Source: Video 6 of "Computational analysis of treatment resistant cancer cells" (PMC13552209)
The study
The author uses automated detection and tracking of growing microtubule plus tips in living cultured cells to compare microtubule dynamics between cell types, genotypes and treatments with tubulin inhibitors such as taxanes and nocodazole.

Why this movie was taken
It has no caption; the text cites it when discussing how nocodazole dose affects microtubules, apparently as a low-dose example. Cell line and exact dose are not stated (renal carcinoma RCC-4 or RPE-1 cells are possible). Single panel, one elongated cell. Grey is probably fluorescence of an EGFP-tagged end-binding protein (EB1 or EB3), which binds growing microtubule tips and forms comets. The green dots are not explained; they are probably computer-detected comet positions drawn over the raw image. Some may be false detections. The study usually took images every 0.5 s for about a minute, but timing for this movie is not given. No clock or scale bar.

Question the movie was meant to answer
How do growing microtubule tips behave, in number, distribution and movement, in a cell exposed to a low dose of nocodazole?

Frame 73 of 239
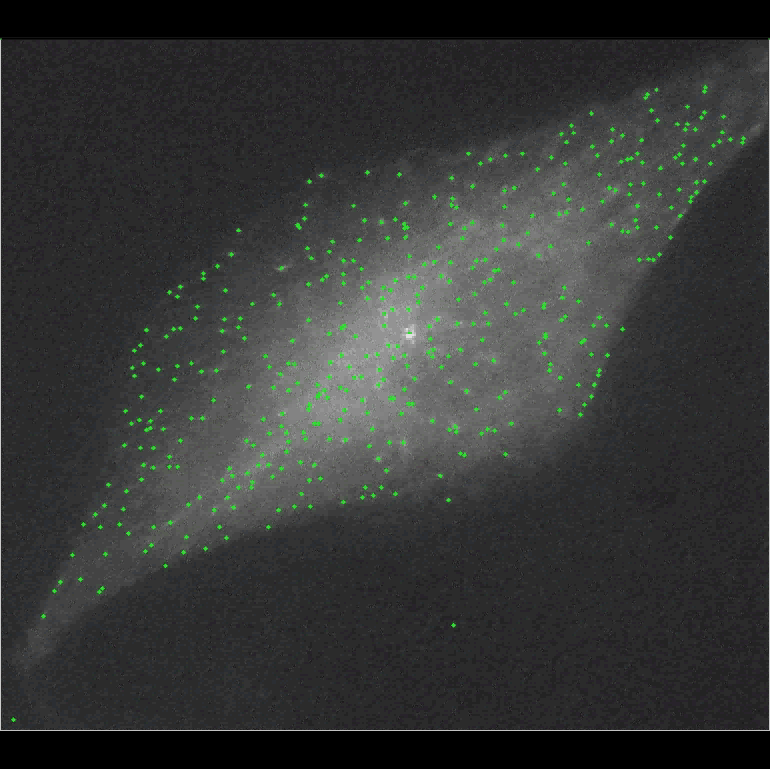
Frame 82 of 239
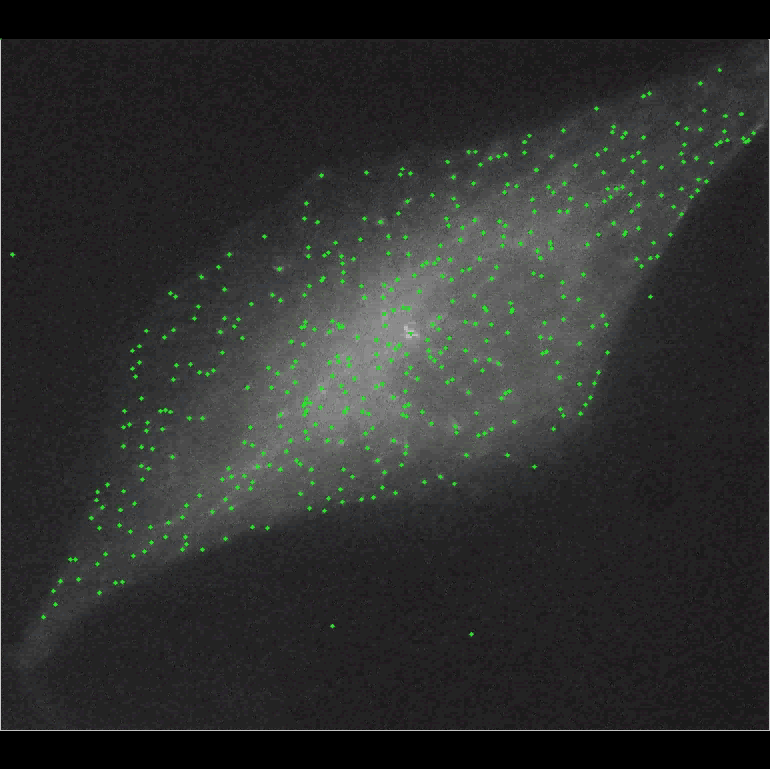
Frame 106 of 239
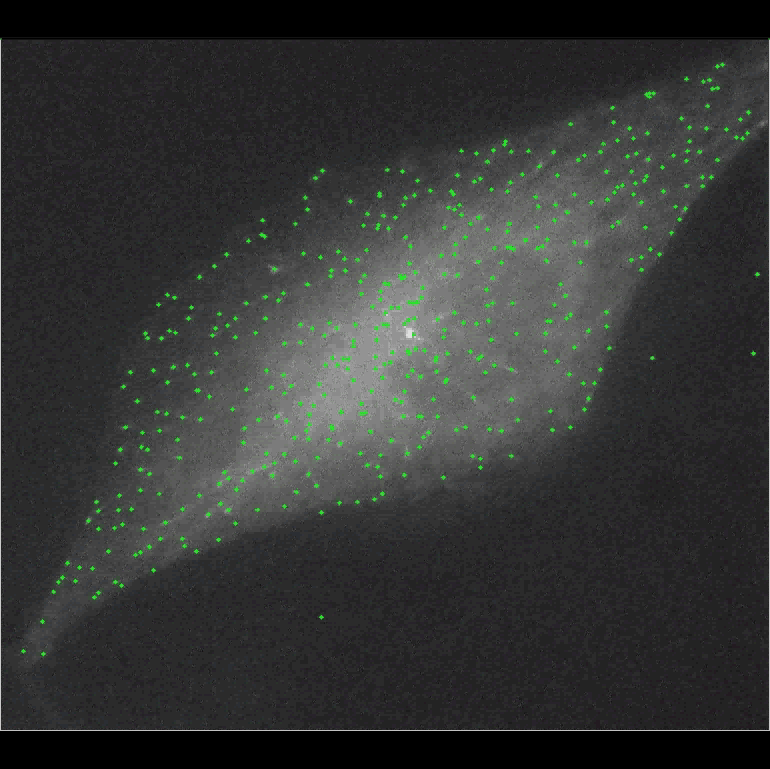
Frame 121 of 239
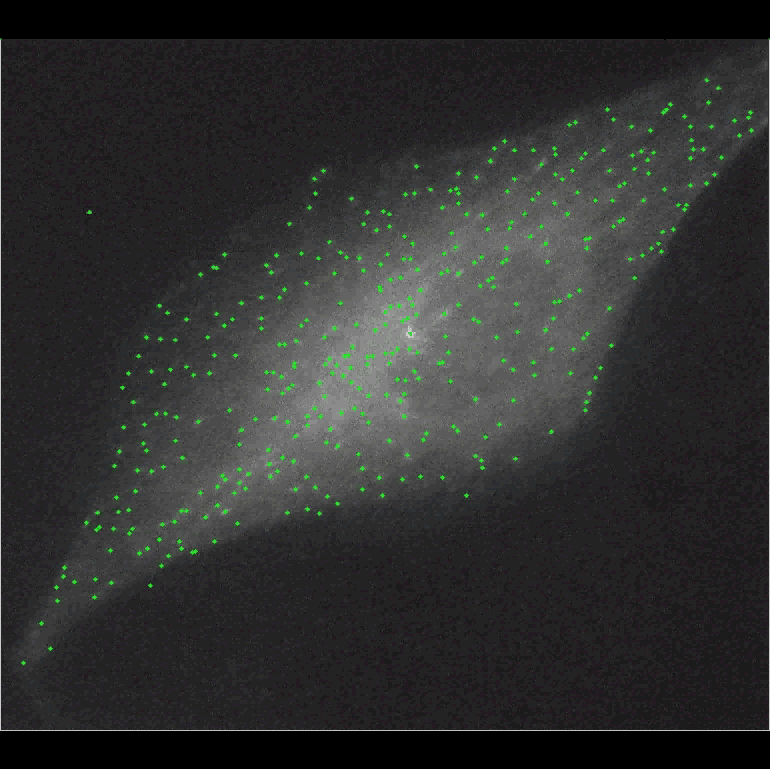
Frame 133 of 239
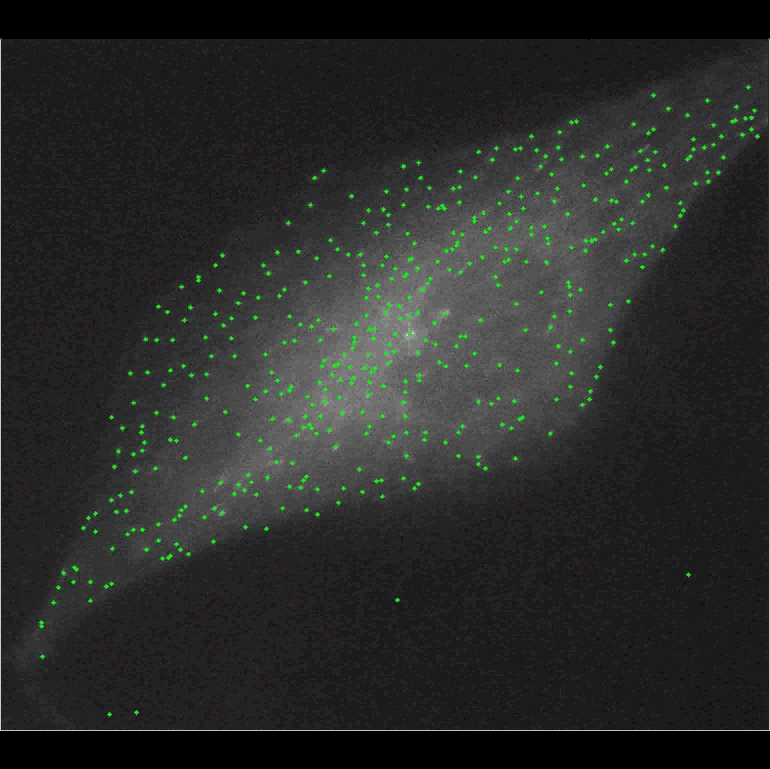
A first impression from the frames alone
EB streaks look too long and too long-lived for how slowly they move. Frames: the upper-taper streak stays visible for about 48 images and advances only somewhat more than its own length. Other streaks advance about a third of their length in 6-10 images. Established: comet length is roughly growth speed times the residence time of EB sites at one place, reported as about 2 s for EB3 in HT1080 cells (PMC8606533). The ratio of length to displacement per image needs no scale bar. At the assumed 0.5 s interval it implies roughly 5-20 s of residence, several times too long. Inference: the cap may mature slowly in these drugged cells, EB may bind lattice behind the tip, a bundle of staggered ends may look like one streak, optical blur may lengthen it, or images were taken much faster than 0.5 s. Each would change how speeds from this type of movie are read.

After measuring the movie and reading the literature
Long slow EB streak is probably ordinary
A few glowing streaks really do look long for how slowly they move, but averaged over 592 tracked spots in this cell the tail fades in about four images (2 s if images were 0.5 s apart), as published for ordinary growing microtubule tips; single streaks are too hidden by drawn-on dots to be judged one by one.

A growing microtubule tip carries EB protein in a comet whose tail fades as the binding sites mature. Tail decay length divided by speed gives the site lifetime. The first reader thought three streaks were several times too long for their speed.

What could not be settled comes first. Each streak has a green dot drawn over its middle, and a single comet injected under that same dot pattern is poorly measured: a true 10 px tail returned 3.3 px or less in 11% of trials, with wide scatter. No verdict on one streak alone is safe. Interval and pixel size are also unstated, and no matched untreated movie exists.

The streaks are real, 3 of 3. The file holds 80 unique images, each shown three times. The main streak runs straight outward for about 42 images at 0.54-0.56 px per image with a visible length near 16 px; the flank and oblique streaks move at 0.62 and 0.39. These are usual speeds: 592 dot tracks have a median of 0.61.

The inference set whole visible length, which includes blur, against a published decay time. Fitted as a blurred exponential using only uncovered pixels, the 592-track average decays in 4.0 images (1.9-6.9). Known tails of 1.5 to 15 px injected as ensembles came back close to truth, so a several-fold longer average would have shown. If images were 0.5 s apart this is 2 s, as published for EB3: 2 s untreated, 2.8 s in low nocodazole (PMC8606533). Videos 2 and 5 average 5.8 and 7.1 images, so this movie is not longer than they are.

Individually, the main streak gave 6.0 images in its later part and the oblique one 6.4-7.1. Against this, the flank streak gave about 10.6, and the main streak's first 12 images gave 10-19 depending on the fit. Blur often reached its fitting limit. Temporal autocorrelation also decayed more slowly here than in Videos 3 and 4, though differing zoom and overlays prevent a fair comparison. A few unusual microtubules are therefore not excluded.

An apparent split of the main streak into two co-moving ends coincides with the dot, which covers about 90% of the gap and is never absent, so it is not evidence for a bundle.

The source text searched reports no comet length or length/speed ratio; no figure or supplement could be opened. Verdict: real streaks; ordinary comets on average; the excess is mostly how length was read.

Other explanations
(1) Cell-wide slow cap maturation under drug, about 4%: 592-track average matches published value and is not longer than Videos 2 and 5; no untreated matched control. (2) EB on the lattice or slow maturation on a few individual microtubules, about 8%: flank streak (1 of 3) and early part of main streak measure long, but single fits are imprecise. (3) Staggered ends in a bundle, about 8%: a two-comet model fitted better, but the gap is where the green dot sits (about 90% of gap pixels covered, 0 of 42 images dot-free), so the split cannot be used; overlap is neither shown nor excluded. (4) Imaging much faster than 0.5 s, about 5%: no clock or scale, untestable here; at 0.1 s the average would be 0.4 s, below published. (5) Blur: a contributor, part of best explanation. (6) Stationary centriole or cilium: rejected, streak moves steadily outward at the usual speed. (7) Frame repetition: present but already allowed for by the first reader.

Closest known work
Nearest: PMC8606533 (opened): EB-3 in HT1080, decoration time about 2 s; in 30-50 nM nocodazole speed falls 329 to 236 nm/s, length 1252 to 525 nm, decoration time 2.8 s, judged unchanged. Same: decay/speed of 2-3 s, if 0.5 s holds. Differs: calibrated, another cell line and probe. Left as new: nothing established. PMC13322201 (opened): EB1 decay length scales with growth rate in interphase and the scaling changes in the cell cycle; no nocodazole comparison in the passages read. PMC7018511 (abstract opening only): slower GTP hydrolysis lengthens caps, the mechanism an exotic reading would need.

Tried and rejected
First tracking after inpainting the dots gave side shoulders 8-9 px from the peak, and a two-comet streak; dots covering comet centres explain the split, so those decay lengths for Videos 6, 2 and 5 were refitted with dots masked. The tight interval for the single streak only resamples images and understates its true error, as single injections showed. Temporal autocorrelation half-times were 8, 8, 10 images in Videos 6, 2, 5 against 6 and 4 in the Videos 3 and 4: this goes against my reading in direction, but zoom, overlay and smoothing differ, so it was not used. Absolute speed not calculated: no scale.

